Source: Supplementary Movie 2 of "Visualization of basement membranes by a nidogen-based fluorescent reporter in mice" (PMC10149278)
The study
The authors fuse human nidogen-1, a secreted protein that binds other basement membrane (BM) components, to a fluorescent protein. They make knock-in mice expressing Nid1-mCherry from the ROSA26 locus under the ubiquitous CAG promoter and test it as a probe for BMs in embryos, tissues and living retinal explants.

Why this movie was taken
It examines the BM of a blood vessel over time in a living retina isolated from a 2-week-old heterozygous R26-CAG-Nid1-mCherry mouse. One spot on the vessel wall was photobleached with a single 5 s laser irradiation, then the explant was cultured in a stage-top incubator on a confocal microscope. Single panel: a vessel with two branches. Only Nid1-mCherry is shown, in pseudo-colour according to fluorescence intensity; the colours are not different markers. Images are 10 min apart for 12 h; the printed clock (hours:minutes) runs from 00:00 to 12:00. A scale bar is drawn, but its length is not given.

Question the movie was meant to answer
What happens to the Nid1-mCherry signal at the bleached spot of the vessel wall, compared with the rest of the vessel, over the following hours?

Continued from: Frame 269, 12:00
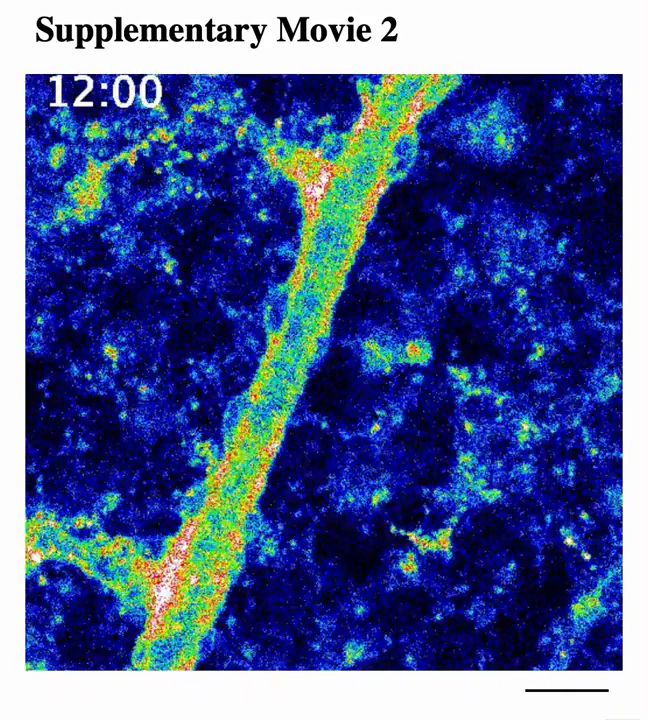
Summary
Endothelial cells of this retinal vessel, and probably pericytes on its flanks, are wrapped in basement membrane. Secreted Nid1-mCherry marks where nidogen is held there, presumably by laminin and collagen IV. At 00:00 the bleach leaves a dark break in one wall, while the tube keeps its course. Little returns by 00:10. The wall then refills slowly: about a fifth of its neighbours' displayed signal at 00:40, a third at 01:20, nearly two fifths at 02:10 and about half at 06:30. Bleached molecules alone cannot restore fluorescence, so unbleached nidogen probably arrived. Depth shifts at 02:20, from about 07:00 and at 08:40 changed the whole vessel, limiting later comparison. From 08:40 to 12:00 the wall stays at roughly two thirds to seven tenths of its neighbours, continuous but still weaker. The vessel keeps its form, while granules nearby rearrange throughout, suggesting that cells remain active.

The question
The bleached wall regains Nid1-mCherry gradually, over hours, to well over half but not all of the neighbouring signal; the rest of the vessel keeps its labelled outline. Comparing 00:10, 02:10, 05:10 and 06:30 shows the return most clearly, because the neighbouring rails are almost equally bright at those times. This supports nidogen exchange or new deposition, with another fraction probably held longer. The stretch fills broadly, its upper part slightly ahead and its lower edge almost fixed. That favours supply from fluid or nearby cells but does not exclude movement within the sheet. Elsewhere, nidogen turns over faster than laminin and collagen IV and can move laterally (PMC10411871), while collagen IV in embryonic mouse skin recovered by 7 to 54% in 3.5 hours depending on the site (PMC11629887). Depth drift, one bleached site and a display scale of unknown linearity prevent an exact rate or final fraction. The jump at 08:40 adds apparent recovery because the optical section changed.

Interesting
Vessel branch points stay brightest from 00:00 to 12:00. Their matrix may be thicker or richer in nidogen, or walls may simply overlap there. The pattern is clear, its cause uncertain. Three-dimensional imaging with laminin and collagen IV staining, plus bleaching at branches and straight segments, would separate these.

Thin loops on the vessel flanks recur at similar places (02:10, 06:30, 12:00). They are probably pericyte basement membrane, dimmer than the main wall, and could exchange nidogen differently. I am moderately confident; a pericyte reporter and bleaching of single loops would test this.

A bright punctum sits on the bleached wall from 08:40 to about 11:10. It could be a secretory or lysosomal vesicle in a vessel cell, or a clump of matrix. It appears with the depth jump, so it need not be new, and recovery elsewhere along the stretch does not depend on it. Z-stacks with endothelial and vesicle markers would tell.

Tissue granules regroup over tens of minutes, such as the V at 02:10, the rod at 08:10 and the hook at 11:40. They could be secretory vesicles, taken-up nidogen in lysosomes, or autofluorescence; lipofuscin-like autofluorescence in microglia is small to negligible in young postnatal mouse cortex (PMC10624656), but retina was not tested there. Movement within cells is probable, though drift contributes. Reporter-negative retinas, microglial, glial and lysosomal markers, and z-stacks would help; blocking secretion while following the bleached wall would test whether cells supply its nidogen.

